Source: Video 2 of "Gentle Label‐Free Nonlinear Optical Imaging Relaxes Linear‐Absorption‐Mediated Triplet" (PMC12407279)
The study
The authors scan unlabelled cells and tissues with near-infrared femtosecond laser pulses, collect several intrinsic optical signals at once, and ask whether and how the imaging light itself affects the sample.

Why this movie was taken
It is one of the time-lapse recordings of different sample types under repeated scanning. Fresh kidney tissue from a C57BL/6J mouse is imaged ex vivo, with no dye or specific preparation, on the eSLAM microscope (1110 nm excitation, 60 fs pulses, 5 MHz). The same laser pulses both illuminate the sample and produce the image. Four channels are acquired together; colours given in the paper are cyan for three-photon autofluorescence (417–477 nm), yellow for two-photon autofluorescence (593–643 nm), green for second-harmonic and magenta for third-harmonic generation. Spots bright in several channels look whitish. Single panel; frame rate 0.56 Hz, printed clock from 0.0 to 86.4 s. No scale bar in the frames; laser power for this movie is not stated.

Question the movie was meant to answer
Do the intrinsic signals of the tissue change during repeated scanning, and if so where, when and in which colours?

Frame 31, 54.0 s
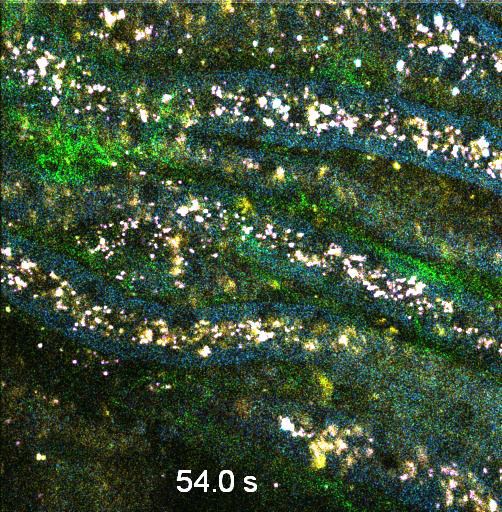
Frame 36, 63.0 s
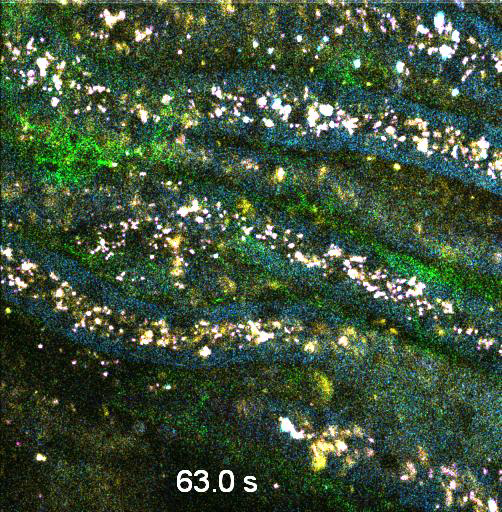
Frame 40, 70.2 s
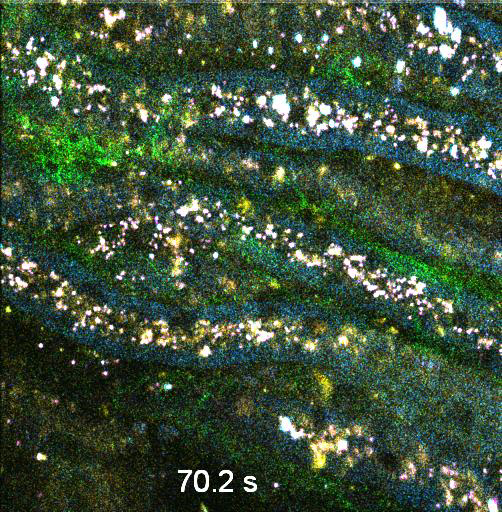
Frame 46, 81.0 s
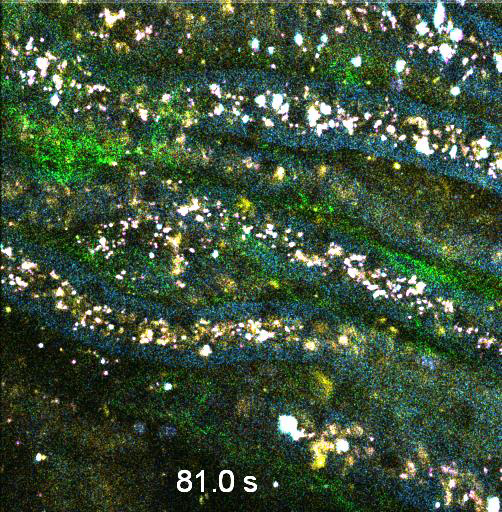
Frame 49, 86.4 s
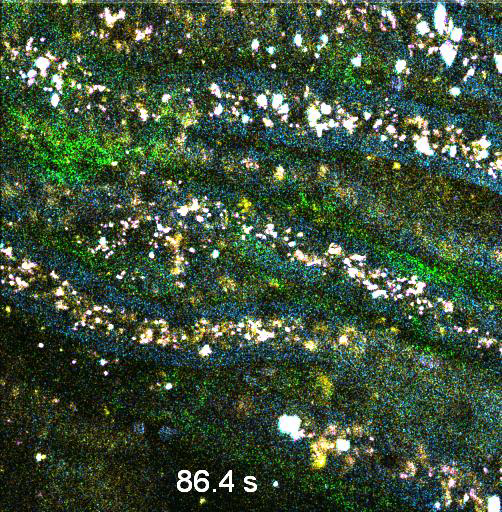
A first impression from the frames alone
Abrupt enlargement, rounding, splitting and rejoining of already bright granules. Seen: after slow build-up, bright areas jump within one or two scans (upper tubule about 65-67 s, lower cluster tip just after 70 s). One merged body breaks at about 75.6 s and is large again by the end, and others become rounded or spindle-shaped. Inference: a smooth photochemical gain alone should not split and rejoin a body, so local melting, membrane rupture, fusion or a transient microbubble may follow the chemistry. Saturation can exaggerate size, but explains reversible splitting less easily.

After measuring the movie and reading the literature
Laser-lit kidney granules jump, and two shrink
In one recording of unstained mouse kidney scanned repeatedly by a femtosecond laser, four bright bodies suddenly looked larger between two scans and two of them then shrank and separated from neighbours, which may reflect local physical damage but could partly be brightness or movement in an overexposed image.

The movie shows kidney tubules packed with bright granules under repeated femtosecond scanning. Most barely change, while a few slowly brighten. From 63 s, four bodies change abruptly. In the upper tubule, one grows from 194 to 249 px in one scan (64.8 to 66.6 s), reaches 291 at 70.2 s and falls to about 214 by 75.6 s, leaving two pieces that do not rejoin. The lower tip jumps from 169 to 249 px between 70.2 and 72.0 s and keeps growing. The right-hand body merges with neighbours, breaks at 75.6 s and partly reconnects. Its neighbour enlarges at frame 48.

So 4 of 4 enlarge, 2 of 4 shrink and split, 1 of 4 partly rejoins. A census found seven changes beyond 35 px, all on these bodies, none before frame 36; ordinary variation was 4-6 px, measured early when bodies were smaller. Local drift stayed within 0.45 px, so whole-field drift or refocusing does not explain them.

Is this shape change, or brightening of clipped spots? The test that would decide, unsaturated or depth-resolved data, does not exist here. The upward steps prove nothing: a 1.7-4-fold gain gives the same area. The reversals are stronger but rest on few events. In 1 of 4 bodies the outline narrows and loses its lower part while its upper end advances; one brightness factor cannot do both, though that end lies close to the frame edge. The upper body ends with a different outline.

Against a physical reading: no cavity is visible, interiors are clipped, magenta edge pixels also occurred early, the two shrinkages fall in adjacent frames, and the right-hand surroundings slowly lose correlation, as movement through the optical plane might give. In hamster cells 2 of 2 spots also recede without splitting, so shrinkage alone can be milder than collapse. In chicken breast one partly unsaturated rod rounds into a ball, so rounding can be real, but it is gradual. Splitting and rejoining appear in 0 of 4 other movies.

Local physical change is my best reading at about even odds; melting, rupture, fusion and bubbles are untested.

The source paper marks the right-hand spot (Fig. 2b), describes spreading white hyper-fluorescence (Table S5) and reports cavitation in chicken breast. Its kidney time plot, Fig. S7c, was not seen. The group has linked growing fluorescence to bubbles, and femtosecond gas bubbles can last seconds in protein-containing medium. What remains new is a detail of a known damage process.

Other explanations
1. Brightness change plus saturation, about 30%. For: channels clipped; a blurred extended object needs only 1.7-4-fold one-scan gain to match the f37-38, f39-40 and f40-41 areas; hamster spots recede while compact; uneven brightness change among unresolved granules could detach a part. Against: moderate fit of growth (IoU 0.71-0.85, although ordinary frame pairs also reach only 0.83-0.87 in this model), poor fit of shrinkage (0.51-0.57), opposing edges at f43 (1 of 4).
2. Micron-scale movement of material through the single optical section, about 17%. For: no z-stack; the right-hand neighbourhood falls in correlation from 0.987 to 0.814 and drifts 0.45 px; two shrinkages in adjacent frames. Against: registration is smooth through each step; the lower neighbourhood stays at 0.958 or more.
3. Global refocus, laser power change or repeated frame, below 3%: steps local and at several times.
4. Active biological fusion, fission or lysosome rupture: untested, no marker.

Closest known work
Nearest: PMC12407279 (source, opened, passages and figures): same spots, spreading WHF, later cavitation in chicken; describes kidney spots as growing.
PMC10939229 (opened, passages): same group; new 3PAF signal grows until bubbles form and spread, by combined photothermal and photoionization processes; no single-granule steps or reversals in passages read.
PMC9643501 (opened, passages): femtosecond gas bubbles last on average 2.04 s in DMEM and 26.2 s in albumin buffer, coalesce and burst; but 300 nJ pulses in medium, far from these imaging conditions.
PMC4128758 (opened, passages): no autofluorescence increase in fly embryos at 1.1-1.2 um; contrast case.
Left as new: only the scan-to-scan timing, and the shrinkage and separation in 2 of 4 bodies.

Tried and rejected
Dark cavity or dim interior: none resolvable, channels clipped. Magenta rim: few pixels, with comparable earlier values. Up-steps as proof of real enlargement: rejected, 1.7-4-fold gain suffices. Rejoining of the upper body: not found. Global drift, focus and repeated frames rejected. Abrupt steps in other movies: none clear. Literature searches gave no closer paper.

